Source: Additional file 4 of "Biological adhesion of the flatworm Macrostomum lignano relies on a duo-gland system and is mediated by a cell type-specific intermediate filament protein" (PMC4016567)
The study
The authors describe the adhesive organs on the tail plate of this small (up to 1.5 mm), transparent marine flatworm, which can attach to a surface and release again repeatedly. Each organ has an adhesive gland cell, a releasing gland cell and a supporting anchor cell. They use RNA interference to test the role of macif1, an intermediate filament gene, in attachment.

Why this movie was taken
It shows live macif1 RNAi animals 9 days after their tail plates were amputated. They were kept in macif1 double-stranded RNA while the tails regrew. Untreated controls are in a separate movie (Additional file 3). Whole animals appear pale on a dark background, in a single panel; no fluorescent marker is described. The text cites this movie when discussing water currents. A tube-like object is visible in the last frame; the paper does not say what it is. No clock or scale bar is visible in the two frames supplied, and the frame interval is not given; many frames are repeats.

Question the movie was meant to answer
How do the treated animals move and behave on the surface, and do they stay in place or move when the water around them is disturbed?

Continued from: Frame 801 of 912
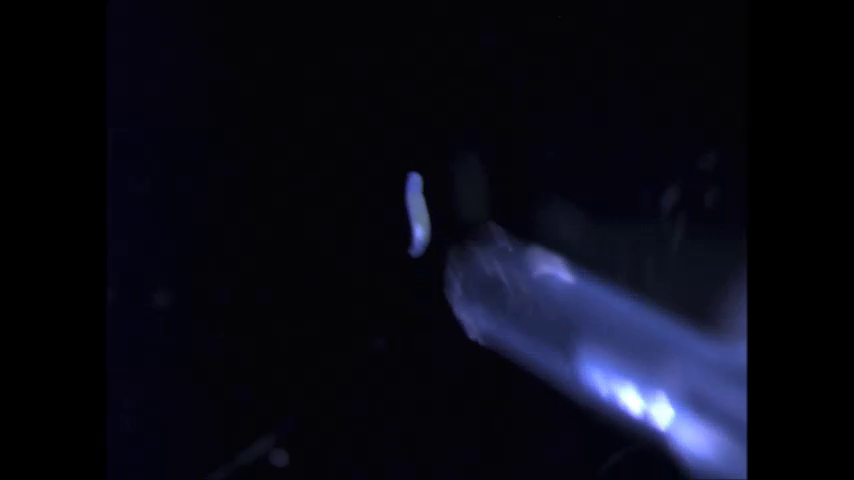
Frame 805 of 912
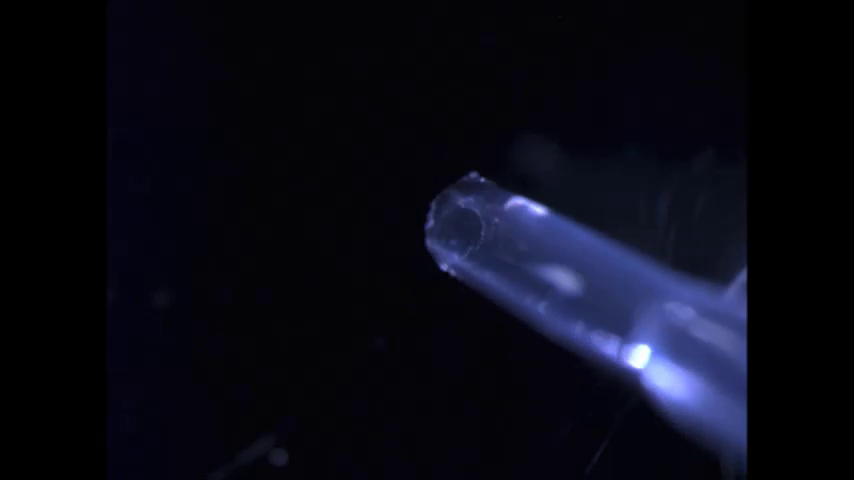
The treated worm is most likely sucked into the pipette a third time, again with no sign that its regrown tail holds the dish. It barely shifts as the tip comes alongside, keeping its shallow S, and then vanishes from the dish in a single frame step. The tip stops just short of the place where the worm lay and the flake does not move, so the animal was displaced, not merely hidden. Such speed points to inflow, because gliding or muscle could hardly carry it that far.

A pale oval now lies inside, about a body length behind the mouth, and is probably the worm, shortened by longitudinal muscle or tilted; the paler streaks farther up could be glare or could be the animal instead. No stretched body runs back to a fixed tail. This repeats the earlier failures and fits weak load-bearing in macif1-depleted anchor cells, but the worm had only just been expelled and its tail may not have attached.

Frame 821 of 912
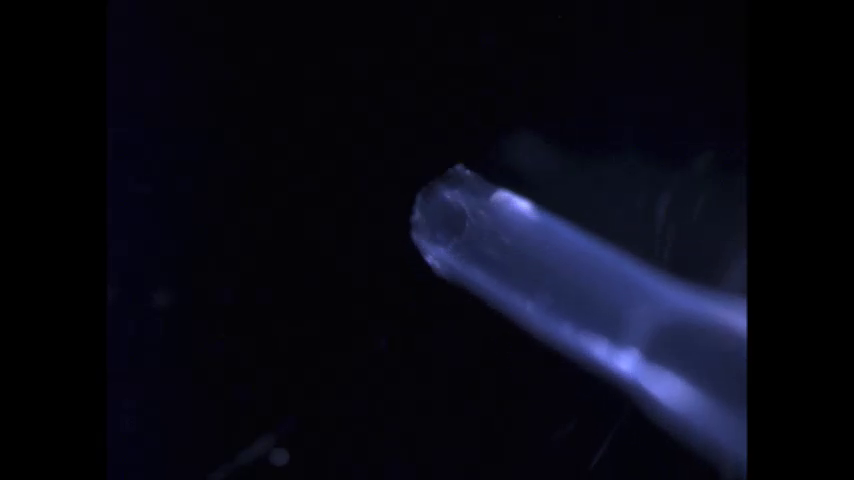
The treated worm is drawn farther up the pipette, so its regrown tail again shows no hold on the wall. The pale oval slides inward by more than its own length within a few frames, blurring as it goes, while the mouth moves only slightly. Continued inflow explains this better than ciliary gliding. The oval is then gone from the visible shaft, while the wall highlights remain. Its loss, with no worm left on the dish beside the still flake, supports the third capture I inferred.

The paler streaks farther up shift inward and vanish too, so they were probably part of the animal or its image refracted by the wall, and fixed glare now looks less likely. No stretched body or trailing end marks a glued tail. This fits weak load-bearing in macif1-depleted anchor cells, but tail contact with the wall is unseen. For the rest of the interval no worm is visible, so its grip cannot be judged.

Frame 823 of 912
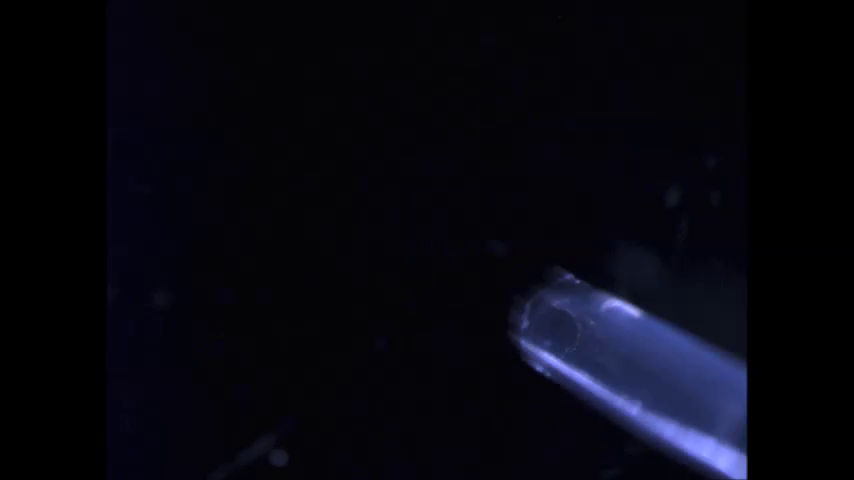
The treated worm probably stays out of sight, farther up the pipette, as the tip draws back within two frames, so this step shows no new test of its regrown tail. The floor the tip uncovers holds no recognisable worm, and no stretched body trails from the mouth, while the flake stays put. This agrees with the third capture and with no lasting hold on the dish.

A bright patch on the wall just behind the mouth travels with the glass, but it thins to an arc as the tube moves, so it is probably glare and not a worm gripping the wall. The faint small patch left where the mouth had been, and those beside the shaft, look too dim to be the animal and are more likely debris or reflections. Whether macif1-depleted anchor cells are bearing any load inside the tube cannot be seen.

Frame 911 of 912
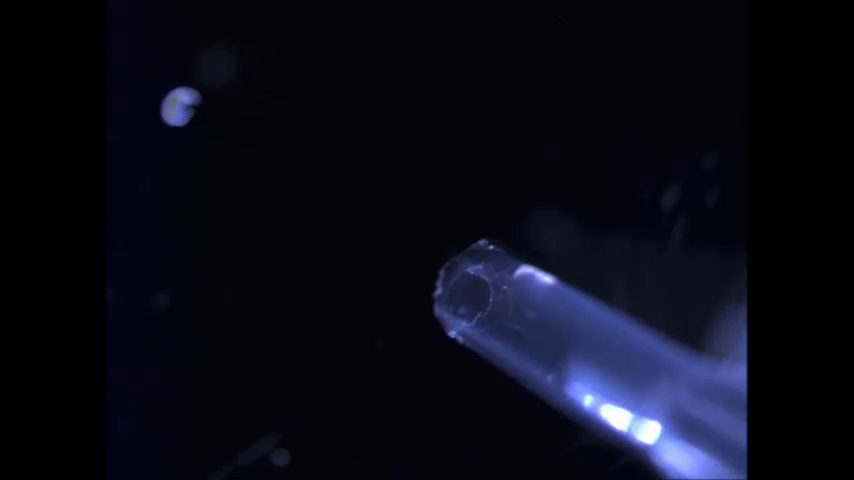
The treated worm is flushed out once more, still alive, and its regrown tail does not resist either flow for long. It first reappears as a pale blur sliding outward along the shaft, probably on outflow, and then sits half out of the mouth with one end projecting. It pulls that end in and curls just inside the rim, where it stays for about 16 frames, shifting by less than a quarter of a body length relative to the tube. That could be a brief grip on the rim or only slack flow. Within two more frames it is gone from the visible shaft, so inflow probably drew it back, and no stretched, tail-held body is seen as it goes. A blurred streak then runs outward from the mouth, and the worm comes to rest three to four body lengths away along roughly that line while the flake stays put. That is probably outflow, as gliding would be too slow.

The worm ends in a tight C, so longitudinal muscle still contracts along its inner side. Repeated suction and expulsion without a lasting hold fits weak load-bearing in macif1-depleted anchor cells. Tail contact was never resolved, however, so failed glue or an unattached tail remains possible, and the controls are needed to tell how unusual this is.

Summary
Macrostomum normally glides on cilia, steers with body-wall muscle and grips with tail-plate organs, in which an anchor cell is thought to carry pulling force from the glue to the body (PMC8621496). Here those organs regrew while macif1 was silenced. In frames 1–597, a crowd of worms bent, curled, crossed and dispersed in different directions, probably by ciliary gliding, so locomotion survived the treatment. A few kept one end nearly still while the rest swung or shortened (frames 203–597), but no evident current tested those possible holds. At about frame 599 the movie cuts to a single worm facing a tube, probably a pipette. It was caught half in the mouth at frame 619, briefly stretched, and was inside by 621. It was expelled by 669, recaptured at about 701–709, expelled again by 781, probably captured a third time by 805, brought back to the rim at about 851–871, drawn in once more and ejected at about 897. It uncurled and recurled between flows, so its muscle still worked, and no end held it against flow for more than an instant.

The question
The movie answers this partly. Undisturbed treated worms glide, bend and disperse actively (frames 1–597). When the water is moved, the one worm tested does not stay in place: it is taken in (617–621), expelled (663–669), taken in again (701–709), expelled (773–781), probably taken in a third time (803–805) and finally ejected three to four body lengths (897–911). In the control movie, captioned as showing that all individuals adhere after 9 days, a worm near a similar tip keeps over one spot of the dish for about 400 frames while its body swings and shortens. The contrast fits weak load-bearing in anchor cells lacking macif1, and macif1 knockdown is reported to alter anchor-cell shape and prevent attachment (PMC8621496). The comparison is not matched, however: the control's tip stays roughly two body lengths away, and that worm changes place later in its movie. Tail contact was never resolved, flow was inferred without a tracer, and only one treated worm was loaded, so failed glue or an unattached tail remains possible here.

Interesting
First, some undisturbed treated worms pivoted around a nearly still end (frames 261–411 and 489–597), and one worm's probable tail plate moved and then rested again (frames 411–489). Control worms labelled "attach" in their movie contract and swing around a still tail in much the same way. Weak residual grip could survive when only the animal's own muscle pulls, or a resting end could mimic attachment; low confidence. The half-swallowed worm's brief stretch (frame 619) and its lagging rear end (frames 785–791) leave the same doubt. Graded flow with close-up tail imaging, in treated and control worms, could measure the force at which each lets go.

Second, the flushed worm was curled or shortened at several points (frames 599, 623, 673, 699 and 911). This could be muscular recoil from disturbance, or the posture of a worm with no anchored tail to stretch against. I am confident of the curling but not its cause, and control worms curl and shorten too, which favours recoil. Gentle vibration without flow, and flow on worms without tail plates, would separate these.

Third, some worms carried a bright body near one end (frames 261 and 597), probably a maturing egg. Egg production may therefore continue or resume during tail regrowth; moderate confidence. Higher-magnification imaging, egg counts and staining of yolk or germ cells in regenerating and intact animals could test it.

